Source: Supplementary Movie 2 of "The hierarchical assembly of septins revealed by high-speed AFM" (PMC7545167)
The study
The authors purify recombinant budding yeast septins (Cdc3, Cdc10, Cdc11, Cdc12) from E. coli, place them on a solid support, and use HS-AFM in buffer to study their behaviour under different salt, pH and protein concentrations. The basic unit is a rod of eight subunits, Cdc11-Cdc12-Cdc3-Cdc10-Cdc10-Cdc3-Cdc12-Cdc11, about 32 nm long.

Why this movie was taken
It belongs to a pair of movies looking at septins in buffer without added monovalent salt (25 mM HEPES-NaOH, pH 7.5, 2 mM CaCl2, 0.5 mM BME). No cells or fluorescent markers are involved; the false colour is AFM topography, normally brighter for higher features. It is a single small panel with a printed clock from 0 to 19 s, about 1 s per frame. The support is probably mica; no scale bar is visible, and the text does not say which individual septins are in view.

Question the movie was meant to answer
Do septin particles on the surface change in number, size, shape or position over these seconds without monovalent salt, and if so how?

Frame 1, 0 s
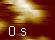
The system is a set of purified yeast septins adsorbed to a solid support, without membrane, cell or partner proteins. Cdc3, Cdc10, Cdc11 and Cdc12 join through alternating interfaces into a nonpolar, eight-subunit rod about 32 nm long, with Cdc10 at its centre and Cdc11 at both ends. In other work, high salt keeps rods apart, whereas low salt lets Cdc11 ends join into filaments that pair laterally [PMC4653696]. In the yeast cell, such filaments form on the plasma membrane at the bud neck, where they scaffold division proteins. Here, with no added monovalent salt, charges are weakly screened, so septin-septin and septin-support contacts may both be strong; calcium could bridge negative protein to a mica-like surface. The experiment asks whether the adsorbed particles hold still, move, merge or come apart over seconds.

At 0 s the septins are already bound as a tall, irregular mass that runs out of view at one border, with lower shoulders; lower particles lie apart from it at the edges of the view, with low, apparently bare support between. No rod or subunit is resolved and there is no scale bar, so the mass could be several complexes clustered together or only one or two rods with their parts blurred. Ragged scan lines along its flank could mean loosely held, moving protein or imperfect tip tracking.

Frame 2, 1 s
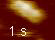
The septin mass keeps its tall core but loses its loosely held flank within about a second. The ragged shoulder present at 0 s has gone, leaving a smoother, elongated body in nearly the same place with about a quarter less footprint, and the separate particle beside it has almost vanished. This favours the idea that the ragged flank was mobile protein, though better tip tracking could also have sharpened the outline.

The core is probably held by many septin-septin and septin-support contacts at once, whereas peripheral protein with few contacts can slide or detach even when low salt strengthens each contact. Whether the lost material left for solution, moved out of view or was swept away by the tip is unknown. On the far side of the bare gap, the low protein seen at 0 s is now caught only as a few short scan-line streaks, as expected if a particle moves between successive line scans. The elongated shape would suit aligned rods or a short filament, but none is resolved.

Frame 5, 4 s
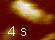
The septins now behave as two populations: a tall cluster that holds its place and low particles that are mostly redistributed from one second to the next. Low protein appears on both sides across the gap at 2 s, beside the cluster's flank at 3 s, and against its far end at 4 s. Most earlier spots empty, but one low particle at the far edge of the gap stays within a fraction of its width from 3 to 4 s, so not all of them are equally loose. The low particles are probably single rods or small oligomers held by few contacts, sliding or hopping on the support, with tip pushing possible. One image per second is too slow to show whether the same particle moves or others land from solution.

The cluster narrows to two joined lobes at 3 s and is broad again at 4 s, so its parts may shift while staying linked, though a tracking lapse could look the same. The particle now touching its end could be docking, as when small septin complexes diffuse in two dimensions and anneal on membranes in other work [PMC5093138], but one frame cannot separate binding from passing contact.

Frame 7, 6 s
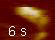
The septin cluster now keeps a low extension at one end while its tall part shrinks at the other. The protein touching that end at 4 s is still there at 5 and 6 s, which favours attachment over passing contact. At 5 s it forms a ragged arm curling into the gap; by 6 s a compact lobe remains, with only a faint trace leading toward a separate low particle. The arm is probably a few rods or a short oligomer, anchored near the cluster and mobile farther out. Its outer part may have broken away, or different particles may have occupied these sites in successive scans.

The cluster's opposite end recedes over the same two seconds while the middle stays put, so whole-field drift is unlikely. Complexes may have detached or shifted there, but the abrupt, line-straight edge at 6 s could also come from a tip-tracking lapse. If the loss is real, my earlier picture of a stationary cluster was too simple: only its middle is firmly held.

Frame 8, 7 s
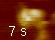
The septin cluster rearranges without breaking up: in one second, its elongated body becomes broader and rounder, with two tall peaks. One peak stays near its earlier place while the other appears on the flank facing the gap, so whole-field drift cannot explain the change. Septin complexes within the cluster have probably slid or pivoted past one another while keeping some contacts, although protein arriving from solution could also add height there. Streaky, low protein now fringes this flank, as expected for loosely held complexes moving during the scan.

The abrupt edge seen at 6 s is now rounded, but the cluster has not regrown beyond it, so real loss or inward movement there looks more likely than a tracking lapse alone. At the other end, the low extension now joins the formerly separate particle in a nearly continuous band. This weakens the idea that the arm had broken for good; a flexible chain of rods, or particles crowding together, would fit.

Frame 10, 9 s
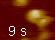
The septin cluster now comes apart: a large lobe, about two-fifths of its footprint, separates from it within about a second, while the peak that stayed in place at 7 s remains. At 8 s the two tall parts lie farther apart, joined by a lower bridge; by 9 s the lobe facing the gap is gone, leaving bare support with a clean edge. This stepwise loss suggests that a few contacts held the lobes together and failed at once, releasing the lobe as a unit. A particle has appeared at the border of the view on that side, partly cut off; what can be seen of it is lower than the lost lobe. It may be part of the released lobe, displaced by diffusion or the tip, but an unrelated arrival is equally possible.

The remaining peak keeps a low, streaky lobe on its other flank, so some protein there is still loosely held. The band linking it to the separate particle had opened by 8 s and stays mostly open, so my flexible-chain idea is weakened in favour of transient crowding. Even without added salt, these contacts are evidently reversible or easily broken.

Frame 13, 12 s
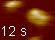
The remaining septin cluster does not keep falling apart: within a second of losing its lobe it pulls together, then holds as one compact body. Its tall peak stays in place, while the ragged lobe beside it is drawn in at 10 s and forms a taller, fuller shoulder at 11 and 12 s. The cluster's footprint stays within about a tenth of its 9 s value, so the loose protein has probably slid into sites with more septin-septin contacts, with little added from solution. Streaks on the outer flank suggest that some protein there is still mobile.

Across the gap, the particle at the border moves sideways by about its own width between 10 and 11 s and then farther into view, while the cluster's peak stays put, so drift cannot explain it. At 12 s it lies almost wholly in view for the first time, nearly as tall as the cluster's peak but covering less than half the cluster's area. It does not rejoin the cluster, suggesting that a compact assembly can slide while adsorbed, perhaps with tip pushing. Low particles still appear and vanish between scans, one in the open gap at 10 s only.

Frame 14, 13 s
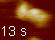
The septin cluster gains a large partner: within one second, the tall particle at the border leaves its place and a lobe of similar height appears against the cluster's gap-facing flank. Only a low trace remains at the border, while the cluster's peak and the low particle beyond its other end hold their positions, so this is not drift. The particle may have slid across the gap and docked, perhaps pushed by the tip, but it is too small to account for the whole partner: the cluster's footprint grows by about four-fifths, more than twice the area the particle covered at 12 s. Unless that particle was scanned only in part as it moved, other protein from solution or from beyond the border must have joined as well, or instead.

A raised bridge joins the two peaks, suggesting direct septin-septin contact, though tip broadening could fill a narrow gap. The arrangement resembles the two-lobed cluster before it split at 9 s. Loss of a lobe followed by gain of one on the same flank supports reversible contacts, probably favoured by weak charge screening, but whether the same septins returned and which interfaces meet are unresolved.

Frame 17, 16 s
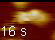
The docked septin assembly stays bound for about two seconds, then changes its position against the cluster without leaving. At 14 and 15 s the two peaks and their raised bridge persist, which strengthens the docking reading over a passing contact. By 16 s the partner's outer peak has gone and its bulk lies alongside the original peak, making one flatter-sided, more continuous body. The original peak barely moves and the joint footprint falls by less than a tenth, so the partner has probably pivoted or slid around the shared contact, perhaps gaining more septin-septin contacts, with tip pushing possible.

A separate particle now sits at the border near the partner's former outer end. It is probably the low protein seen along that border moving across, since the partner has lost little; a small fragment left behind is possible. Streaks on the partner's free flank suggest that some complexes are still mobile there, although poor tip tracking could contribute. Low protein beyond the cluster's other side still changes place every second, including a ragged patch near the cluster at 14 s only, so not every encounter leads to lasting attachment.

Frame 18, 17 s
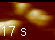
The docked septin partner leaves the cluster between 16 and 17 s, about three seconds after it first appeared there. The bulk alongside the original peak is gone, leaving bare support, while that peak holds its place and keeps a lower shoulder on its other side, so drift cannot explain the change. The core is left with almost exactly the footprint and height it had at 12 s, so the partner neither left much protein behind nor pulled any away. That clean release suggests that it let go as a unit, along the same contact by which it attached, which weakens my idea that its pivot at 16 s had gained it more contacts.

A tall, broad mass now sits across the gap, cut off by the border. It is taller than the partner ever was, and already at least as broad although cropped, so it is more likely a newcomer, or the partner joined with other protein, than the partner alone; a thin streak already crossed that site at 16 s. The separate particle near the partner's former outer end is taller and reaches farther into view, so it may have taken up part of the lost protein. Evidently, large septin assemblies can bind for seconds here without locking together.

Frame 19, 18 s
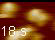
The septin core holds its place, a single peak with a lower shoulder, while both large neighbours move independently within a second. The tall mass cut off by the border across the gap at 17 s has left that site. A mass of similar height now sits farther along the gap, with a low, streaky shoulder below the cluster but not visibly joined to it. The separate particle has shifted by about its own width in roughly the opposite direction, away from the cluster, much as the border particle did between 10 and 11 s. These opposed moves rule out drift and argue against steady tip pushing in one direction. They fit assemblies sliding on weak, easily exchanged support contacts, although one scan per second leaves exchange of particles possible.

A streaky lobe beneath the separate particle ends abruptly along a scan line, so protein may have left mid-scan, or tracking lapsed. The tall mass, now more fully in view, also covers more area than the docked partner added, which again favours a newcomer or a merged body. Either way it is mobile close to the core without attaching, so nearness alone does not make these septins bind.

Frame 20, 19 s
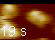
The septin core keeps its shape in the aligned view, a peak with a lower shoulder, while the tall neighbour moves away from it within a second, back toward the border across the gap. The low shoulder below the cluster has gone too, leaving mostly bare support, so the mass has not joined the cluster. It now lies beside the separate particle, with ragged, streaky protein between them. Loosely held complexes probably shuttle or bridge there, but nothing shows a stable bond, and tip pushing or exchange with solution remains possible. The empty strip at one border has widened, so the frames are being shifted to follow the core; it is fixed relative to this alignment, and only the changing distances between particles show real movement.

Over 19 s, septins without added salt change position, shape and apparent number, but one core persists, with nearly the same footprint and height from 9 s on apart from the partner's visit. One large lobe leaves at 9 s, another attaches at 13 s and leaves by 17 s, with no steady growth of the core and no resolved filament, consistent with multivalent yet reversible contacts.

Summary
Purified yeast septins adsorb to a bare support, where septin-septin and septin-support contacts hold them together. Without added salt, weak charge screening probably strengthens both, yet assemblies keep exchanging partners. At 0 s the septins form a tall, irregular mass, which loses its ragged flank by 1 s. Low particles, perhaps single rods or small oligomers, mostly relocate every second, though one stays close to its site at 6-9 s. The cluster loses its tall end by 6 s, reshapes at 7 s, loses a lobe by 9 s (about two-fifths of its footprint), and its remaining core compacts by 12 s. A large partner appears to dock at 13 s, shifts along the core at 16 s and leaves by 17 s, and the core is then as large and as tall as before. Tall neighbours, including one taller than any earlier partner, then move independently, while the core persists to 19 s.

The empty strip that widens along one border from 14 s shows that frames were shifted to correct drift, so the core is fixed only relative to the aligned view. Changing distances between particles remain real evidence of rearrangement, although tip pushing or exchange with solution could contribute. Many contacts probably retain the core, while fewer let other assemblies go. With no scale bar, how many rods each body contains is unknown.

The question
The movie answers this partly. Septin particles change in position and shape, seen in the core's reshaping between 6 and 12 s and the neighbours' moves at 10-13 and 17-19 s. Apparent number and size also change: one cluster becomes two separated bodies by 9 s, two are joined at 13-16 s, and they are apart again at 17 s. The core itself does not grow: its footprint stays within about a tenth at 9-12 and 17-19 s, whereas total protein in view falls by roughly half between 0 and 9 s and rises again by 18 s as masses cross the borders. True number is therefore uncertain, and identities are lost between scans. There is no resolved filament here, although another movie of the paper (Movie 1) shows the surface covered with long filaments; its buffer was not checked. In Movie 3, another small panel, an elongated body also swings and changes length over 22 s, so rearrangement is not peculiar to this spot. Without a salt-containing comparison on the same spot, this movie cannot show that missing salt causes the behaviour, nor exclude tip effects.

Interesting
First, large lobes seem to leave and join as units (9, 13, 17 s), and the core's footprint and height return to their 12 s values once the partner has gone. Septins may thus exchange preformed assemblies along a preferred breaking contact as well as single rods. Confidence is moderate for unit-like movement and low for particle identity: the particle in view at 12 s covers less than half the area gained at 13 s, and the mass seen at 17 s is taller than the partner that left. Faster, wider scans could track each assembly, while varying tip force would test pushing.

Second, the core outlasts its partners, and the docked assembly stays about three seconds. Contact number may set residence time. Confidence is low, with one clear encounter. Many dwell times could be measured against assembly volume, using Cdc11-end mutants and calcium removal to separate septin-septin from support contacts.

Third, lobes slide or pivot while touching (7, 16 s), and the core's shoulder fills out at 10-12 s. Since the footprint changes little at 10-12 and 16 s, septins may exchange contacts without fully separating, allowing local reorganisation with little new protein. Confidence is low to moderate because rods are unresolved and colour is not a calibrated height. Higher-resolution imaging after washing away free septins would distinguish rearrangement from addition.

